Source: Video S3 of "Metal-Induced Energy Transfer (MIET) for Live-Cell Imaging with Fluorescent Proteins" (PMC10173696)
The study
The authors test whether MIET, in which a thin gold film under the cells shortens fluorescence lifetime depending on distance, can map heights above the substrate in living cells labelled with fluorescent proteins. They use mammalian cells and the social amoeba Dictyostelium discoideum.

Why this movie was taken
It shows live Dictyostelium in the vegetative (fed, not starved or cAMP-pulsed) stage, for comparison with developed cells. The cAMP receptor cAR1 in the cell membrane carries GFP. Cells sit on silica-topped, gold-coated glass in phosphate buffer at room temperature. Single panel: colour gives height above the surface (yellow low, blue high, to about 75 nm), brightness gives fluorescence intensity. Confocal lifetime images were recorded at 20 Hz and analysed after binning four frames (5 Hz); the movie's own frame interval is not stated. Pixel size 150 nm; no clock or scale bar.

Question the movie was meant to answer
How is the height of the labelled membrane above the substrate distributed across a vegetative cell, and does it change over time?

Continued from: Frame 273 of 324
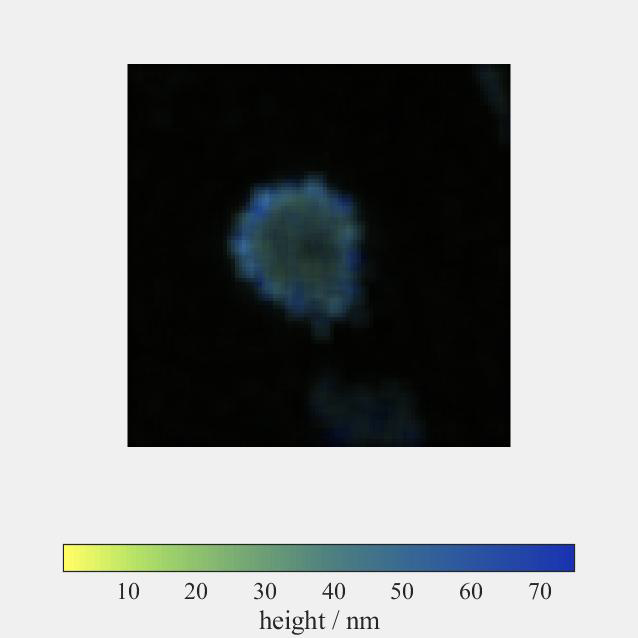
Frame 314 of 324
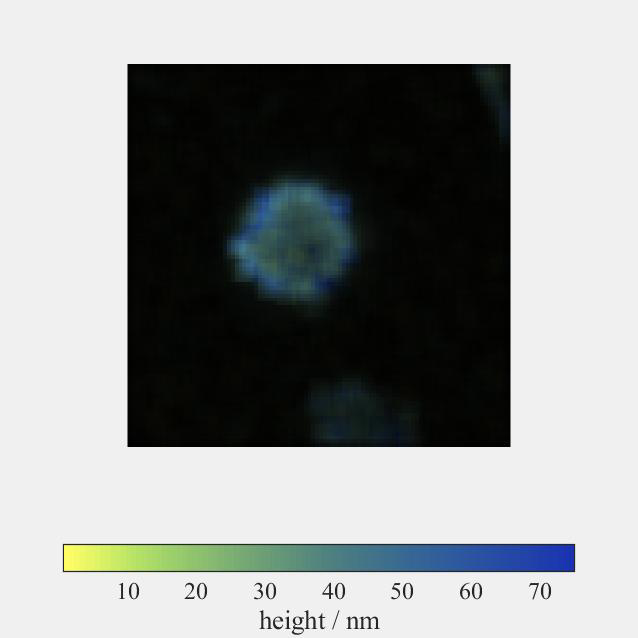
The amoeba is tightening into a smaller, rounder contact while its off-centre dim patch opens abruptly and then slowly fills. Over about three frames the patch spread to roughly four times its area and fell to about 35–40% of the surrounding brightness; it then shrank over the next 20 or so frames to a small, shallow spot. For most of this time it read about 36–42 nm, level with or below the membrane around it, and high readings were confined to a few places in isolated frames. Local lifting is therefore not well supported, although stray background would pull such dim readings down. Fast opening and slow refilling is what one would expect if membrane poor in cAR1 were added at the surface, for instance by contractile-vacuole discharge, and receptor then spread into it; local uptake is another possibility, and neither is labelled.

The margin facing the neighbour drew in over many frames as its last stubs disappeared, probably under cortical contraction. A short flank projection appeared only briefly, whereas a small pointed lobe on the opposite flank has persisted. The remaining contact lies near 39 nm, and the raised collar is now patchy, with much of it down at about 45 nm.

The neighbour has lost its raised corner and rounded its near end, still separated by a clear gap.

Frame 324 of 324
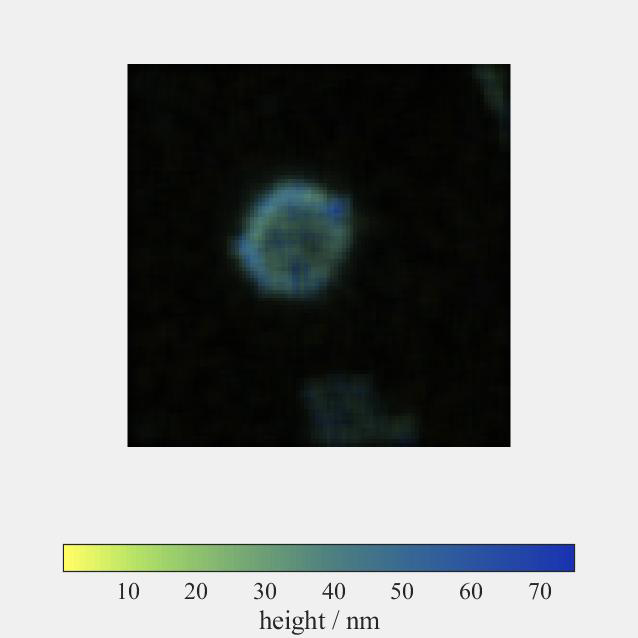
The amoeba ends the movie compact and still attached, with cortical tension probably outweighing the few remaining actin bursts. Its margin has smoothed a little as the pointed flank lobe narrowed at its base, and a small, higher corner projection also remains, so protrusion is confined to short stubs.

The small dim spot has not fully closed: it stays at the same off-centre place at about two thirds of the surrounding brightness, and it still reads no higher than the rest of the contact. Single higher readings, by contrast, change place from frame to frame and are most simply lifetime noise from few photons. The collar held at about 45 nm and drops to about 38 nm only in this last frame, when labelled material at the edge of the field also reads lower, so this is probably a measurement shift rather than settling.

The neighbour has squared its near end and defined a side lobe, without closing the gap. Across the movie a low central contact persisted while peripheral height and adhesion kept changing, without sustained migration of the brighter cell. Its centre has drifted down from about 46 to 39 nm and its margin from about 55 to 45 nm; the neighbour reads lower as well, so bleaching or growing background may contribute.

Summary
A vegetative amoeba holds a persistent low central contact while its margin repeatedly extends and withdraws. Actin polymerisation probably drives most lobes, though abrupt rounded ones could be blebs, and cortical contraction with adhesion release pulls them back; none of this was labelled. Only frame numbers are available for timing. At frame 1 the central ventral membrane lay at about 42–50 nm, inside a 50–65 nm margin. Through frames 7–115 lobes and thin processes came and went on several flanks, some dipping locally to 42–45 nm without holding. By frame 131 the cell had a rounder contact, a raised collar and a transient dim central spot. Around frames 196–200 low membrane followed one broad lobe toward the neighbour; this foothold was still present at frame 209 but mostly peeled away by 232. The cell then rounded up. A dim patch widened abruptly in its contact at frames 280–282 and slowly filled, and by frame 324 the cell was compact with short stubs. The dimmer neighbour advanced and retreated repeatedly without lasting adhesion. The brighter cell never migrated steadily.

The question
The movie answers this partly. The distribution is clear: a broad central contact about 10 nm lower than the margin and lobes (about 46 against 55 nm early; whole-cell mean about 48 nm over the movie). Peripheral change is also clear: lobes rise, dip and withdraw (109–115), and low contact extends and then recedes (196–232). Apparent height also falls slowly, in the centre from about 46 to 39 nm and at the margin from about 55 to 45 nm. This may not be real settling: the neighbour also reads about 8 nm lower by the end, the paper's developed cell falls by about 4 nm during its own movie, and background is stronger late on. The further collar drop at 324 is in one frame only. The developed cell sits much closer, at about 23–27 nm, yet other work finds adhesion strength at least tenfold lower after development (PMC4172474), so height is not a direct measure of adhesion. This is one well-resolved cell, and without a frame interval no rates follow.

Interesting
First, a broad lobe continuous with the low contact (196–209) outlasted narrow-necked lobes such as that of 109–115. Adhesion may need to spread with the protrusion from the body. Confidence is low to moderate, from one example; imaging actin and talin alongside MIET in many cells, including talin or SadA mutants, would test it.

Second, dim spots recurred within the contact (36–38, 70–76, 100–103, 130–134, 171–190 and from about 234 onward). The last two shared nearly one off-centre site, and the final patch opened within about three frames and took some 20 to shrink. These spots did not read higher than their surroundings, which argues for receptor-poor membrane, perhaps from contractile-vacuole discharge, rather than lifting. I am confident of the dimming and its recurrence, but not of its cause; a vacuole marker such as dajumin, osmotic shifts and independent interference microscopy could separate these.

Third, the brighter cell lost protrusions and footprint late, and the neighbour's visible footprint was also smaller at 324 than at 1. Shared stress from light or buffer is possible, as is coincidence, especially as the neighbour is partly out of view. Confidence is low; varying the light dose and time in buffer would test it.

